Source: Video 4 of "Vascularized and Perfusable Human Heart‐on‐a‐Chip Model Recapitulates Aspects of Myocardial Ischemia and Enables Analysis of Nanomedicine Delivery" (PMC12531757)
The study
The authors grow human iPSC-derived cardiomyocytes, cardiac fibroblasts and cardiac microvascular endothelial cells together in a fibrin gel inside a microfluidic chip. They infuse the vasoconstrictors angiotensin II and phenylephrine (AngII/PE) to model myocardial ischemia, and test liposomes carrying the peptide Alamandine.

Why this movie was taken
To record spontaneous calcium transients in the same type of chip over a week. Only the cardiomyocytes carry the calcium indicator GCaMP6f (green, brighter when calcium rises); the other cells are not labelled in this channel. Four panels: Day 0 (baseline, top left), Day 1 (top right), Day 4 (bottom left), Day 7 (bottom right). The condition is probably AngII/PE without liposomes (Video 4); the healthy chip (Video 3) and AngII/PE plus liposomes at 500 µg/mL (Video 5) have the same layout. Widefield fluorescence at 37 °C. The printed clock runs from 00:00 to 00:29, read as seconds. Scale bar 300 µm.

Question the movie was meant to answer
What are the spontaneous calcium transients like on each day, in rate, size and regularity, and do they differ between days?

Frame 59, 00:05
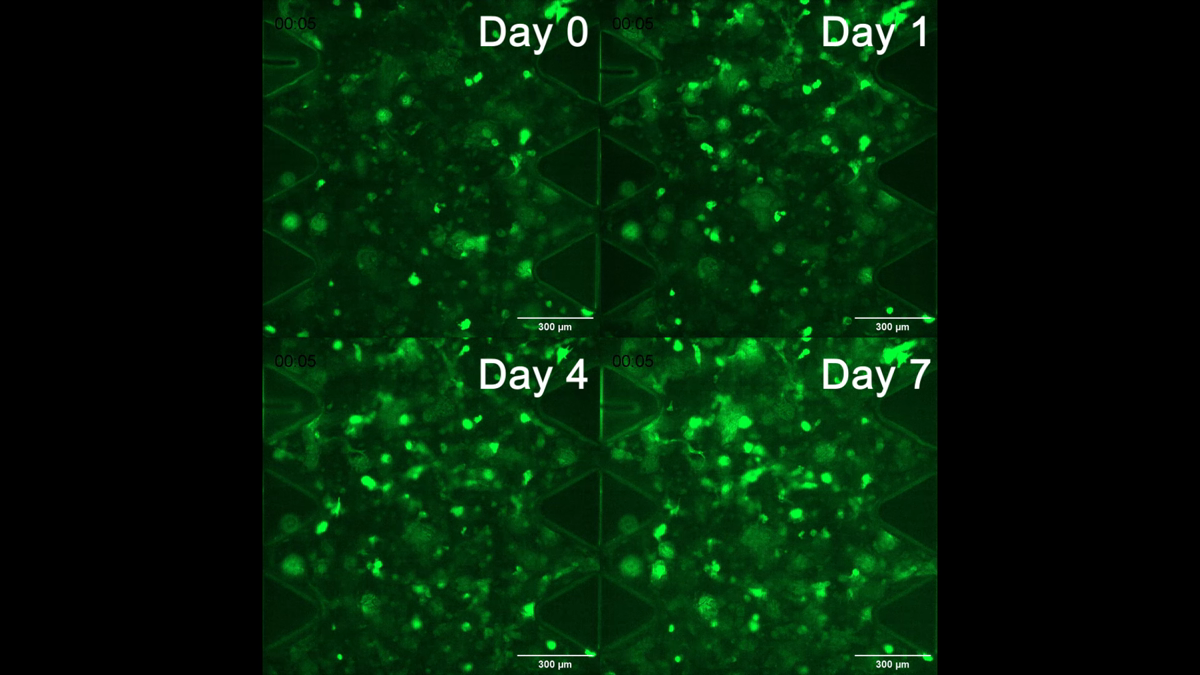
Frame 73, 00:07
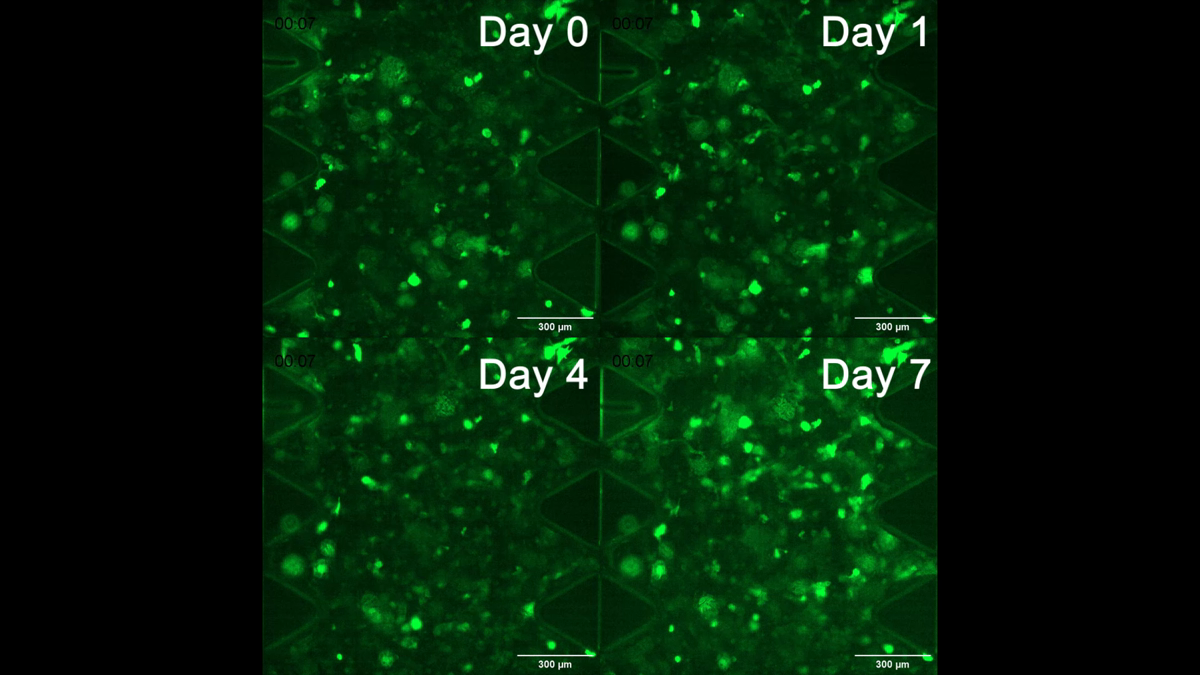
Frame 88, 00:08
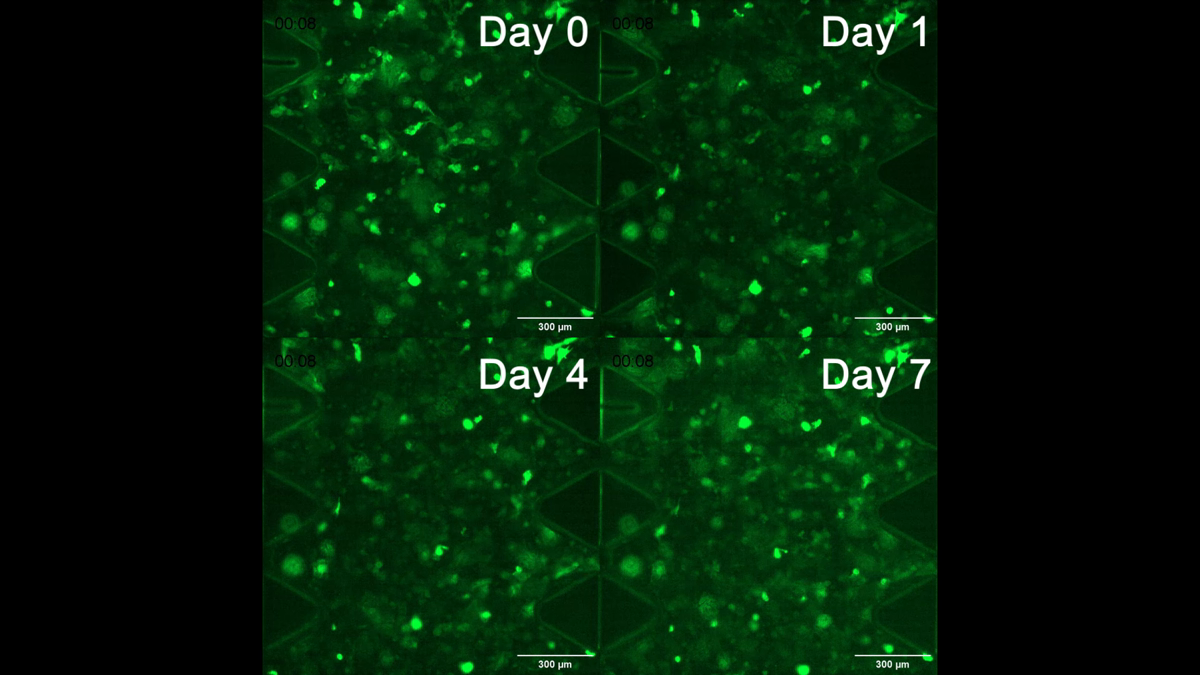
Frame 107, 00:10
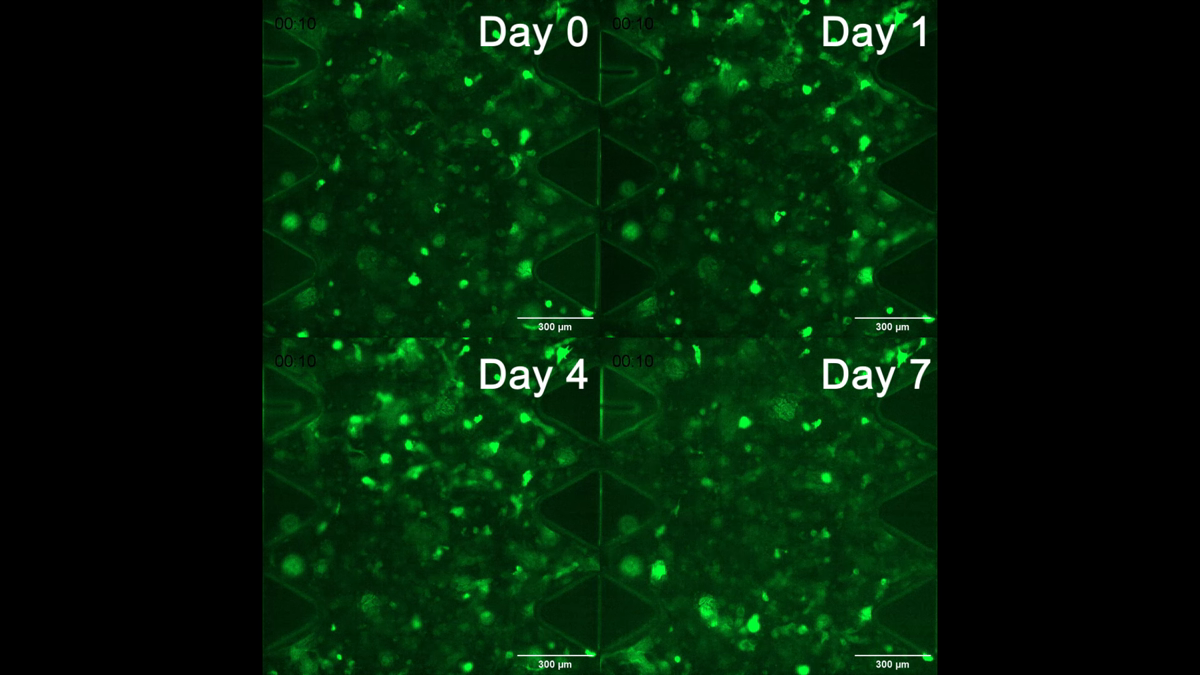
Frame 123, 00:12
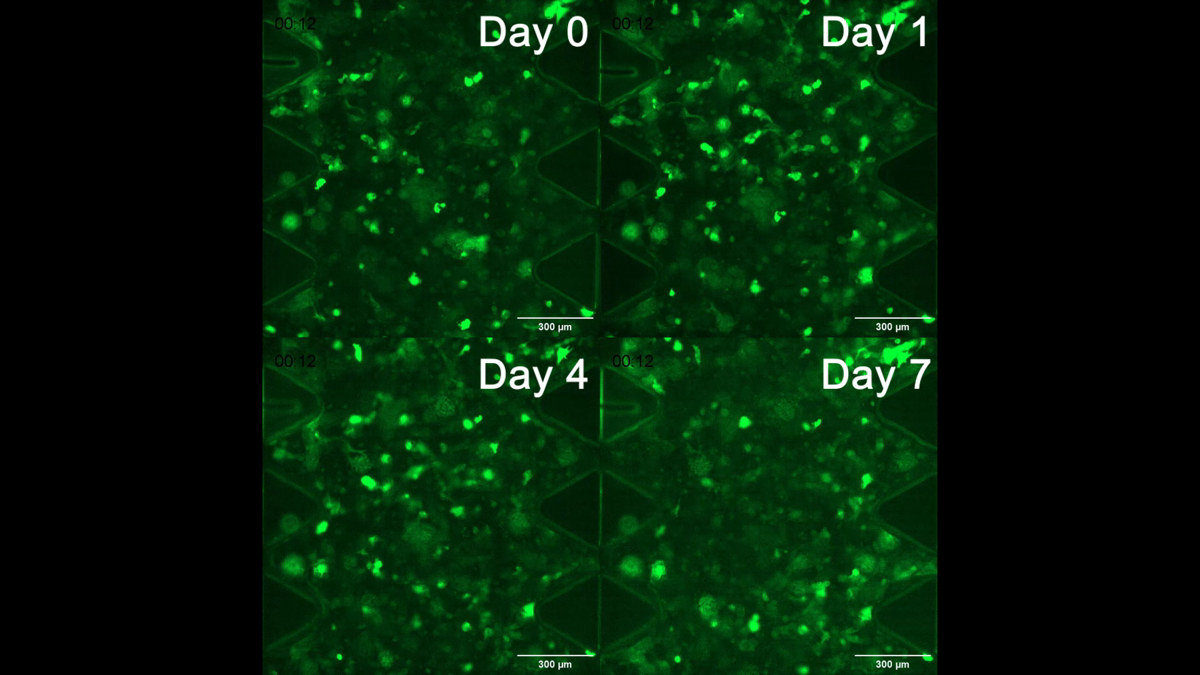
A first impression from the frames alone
A cell at the edge of the slow network fires about twice for each network beat. Seen: this cell is bright with the left-centre network near 5.5, 15 and 24.4 s. It also lights near 10 s (frames 103-112), when the left and centre are quiet, and rises more weakly near 20 s, when only the right side is active. Its spacing is therefore roughly 4.7-5 s, about half the network's 9.3 s. The notes do not describe it. Inference: it may be driven 2:1 with the network, which would favour hidden block over the slow pacemaker the summary prefers. It could also be a private pacemaker that happens to beat at half the period, or a cell captured by the left and right networks in turn.

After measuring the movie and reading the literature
A heart cell beating faster than its neighbours
One heart muscle cell in the damaged-tissue chip beats faster than the cell group beside it on all four recorded days; on Day 7 an extra beat follows only two of three group beats, and the clip is too short to tell a private rhythm from weak coupling, although the cell does not look like the hidden driver of the group.

What the clip cannot do comes first. Deciding between a private pacemaker and a coupled cell needs pacing, voltage or many more beats. Day 7 has three network beats, and no such test exists.

In the Day 7 panel of the probable AngII/PE chip, a compact cardiomyocyte beside the slow left-centre network flashes at 5.35, 10.05, 15.07, 19.70 and 24.45 s on the printed clock. The nearest network cell fires at 4.83, 14.17 and 23.68 s. All five flashes have one footprint, so the 10 s flash is not another cell at a different depth, and the panel has no cut or near-duplicate frames.

'Twice for each network beat' holds for two of three beats. The beats that a 4.75 s rhythm predicts near 0.6 and 29.1 s are missing. Alternating capture by two networks fails, because one right-network beat in four evokes nothing and two come after the cell has fired.

The other panels show the same field, and the registered cell is faster than the left network on four of four days. The days disagree about coupling. On Day 4 the ratio is 2.87 and the phase drifts; on Day 0 the cell's lead shrinks across five beats. Those days look like a private pacemaker. On Day 1 the cell keeps a fixed lead of 0.33-0.34 s over the network in three of three beats after a cut, and 0.28 s by half-rise in one beat before it, at a ratio of 2.02. An independent pacemaker of that period would look so steady in about 2% of simulations. I tested this after seeing it, on few beats, but it counts against a wholly private rhythm. The tight Day 7 timing is no evidence, since a free pacemaker of the same period matches it in 43% of runs.

Hidden 2:1 block with this cell as driver remains unlikely. On Day 7 the network leads in three of three beats. On Day 1 other early sites fire before the cell in four of four, although their link to the network is inferred. I favour an automatic cell with negligible coupling (about 50%) over one intermittently entrained (about 35%).

Fast cells are a small minority elsewhere too: 15 of 397 sampled spots here and 12 of 879 in the two comparable movies, where locking was not tested. Fig. 6B already shows mixed rates in the untreated diseased chip. Independent and intermittently synchronised beating of joined cardiomyocytes is published (PMC3123623).

Two cautions: the printed clock is probably about ten times slow, and the Day 1 panel is cut at frames 72-73.

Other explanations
1. Hidden driver, every second impulse enters the network (2:1 exit block), about 10%. For: on Day 1 the cell fires 0.3-0.4 s before its adjacent network cells in 4 of 4 beats, at ratio 2.02, and on Day 0 it leads in 5 of 5, with a drifting lead. Against: on Day 1 sites such as (713,572) and (885,359) fire 0.26-0.5 s before the cell in 4 of 4 beats (that they belong to the same network is inferred); on Day 7 the network leads in 3 of 3 and its first beat comes with no cell beat in the preceding 4.8 s; Day 4 drifts.
2. The network entrains the cell, which adds own beats (modulated pacemaker), about 35%. For: Day 1 phase; Day 7 latency 0.5-0.9 s in 3 of 3, including the restart. Against: no extra beat after the third Day 7 beat; no lock on Days 0 and 4.
3. Captured in turn by left and right networks, under 3%. Right network (867,480) fires at 5.72, 12.08, 18.43, 24.79 s: 2 of 4 after the cell, 1 of 4 with no response, 1 of 4 followed 1.3 s later.
4. Two cells overlapping in depth, under 3% for the main flashes: one footprint in 5 of 5. Overlap does explain shoulder and halo.
5. Editing artefact, under 2% for Day 7. The Day 1 cut limits Day 1 to 3+1 beats.

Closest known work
PMC3123623 (opened), the nearest: two cardiomyocytes joined by a fibroblast on a chip beat independently, synchronise, and sometimes lose synchrony. Same: separate rhythms with intermittent locking. Differs: designed pairs, no AngII/PE, no 2:1 ratio in the passages read.
PMC8178324 (opened): clusters beat more slowly than most of their isolated cells; 12% of single hES-derived cells beat faster than the fastest cluster. Same: a single cell faster than a network is expected. Differs: isolated cells.
PMC4452796 and PMC12666964: search results only.
Left as new: one cell in a 3D vascularised chip at close to twice a neighbouring network's rate on 3 of 4 days, steady in phase on one of them.

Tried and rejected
My first draft said the cell was unlocked on earlier days; sub-frame timing on all four days contradicted this for Day 1, and the claim was narrowed to Days 0 and 4. Automatic Day 7 onsets that counted shoulders as beats were replaced by footprint-separated traces. A loose survey was replaced by the strict one, which recovers the known cell with 5 beats. Dating the last beat before time 0 failed. The a check script failed on an import. s003 shows vessels and particles; s004 was opened but not viewed. 2:1 locking of fast cells in the other movies was not run.

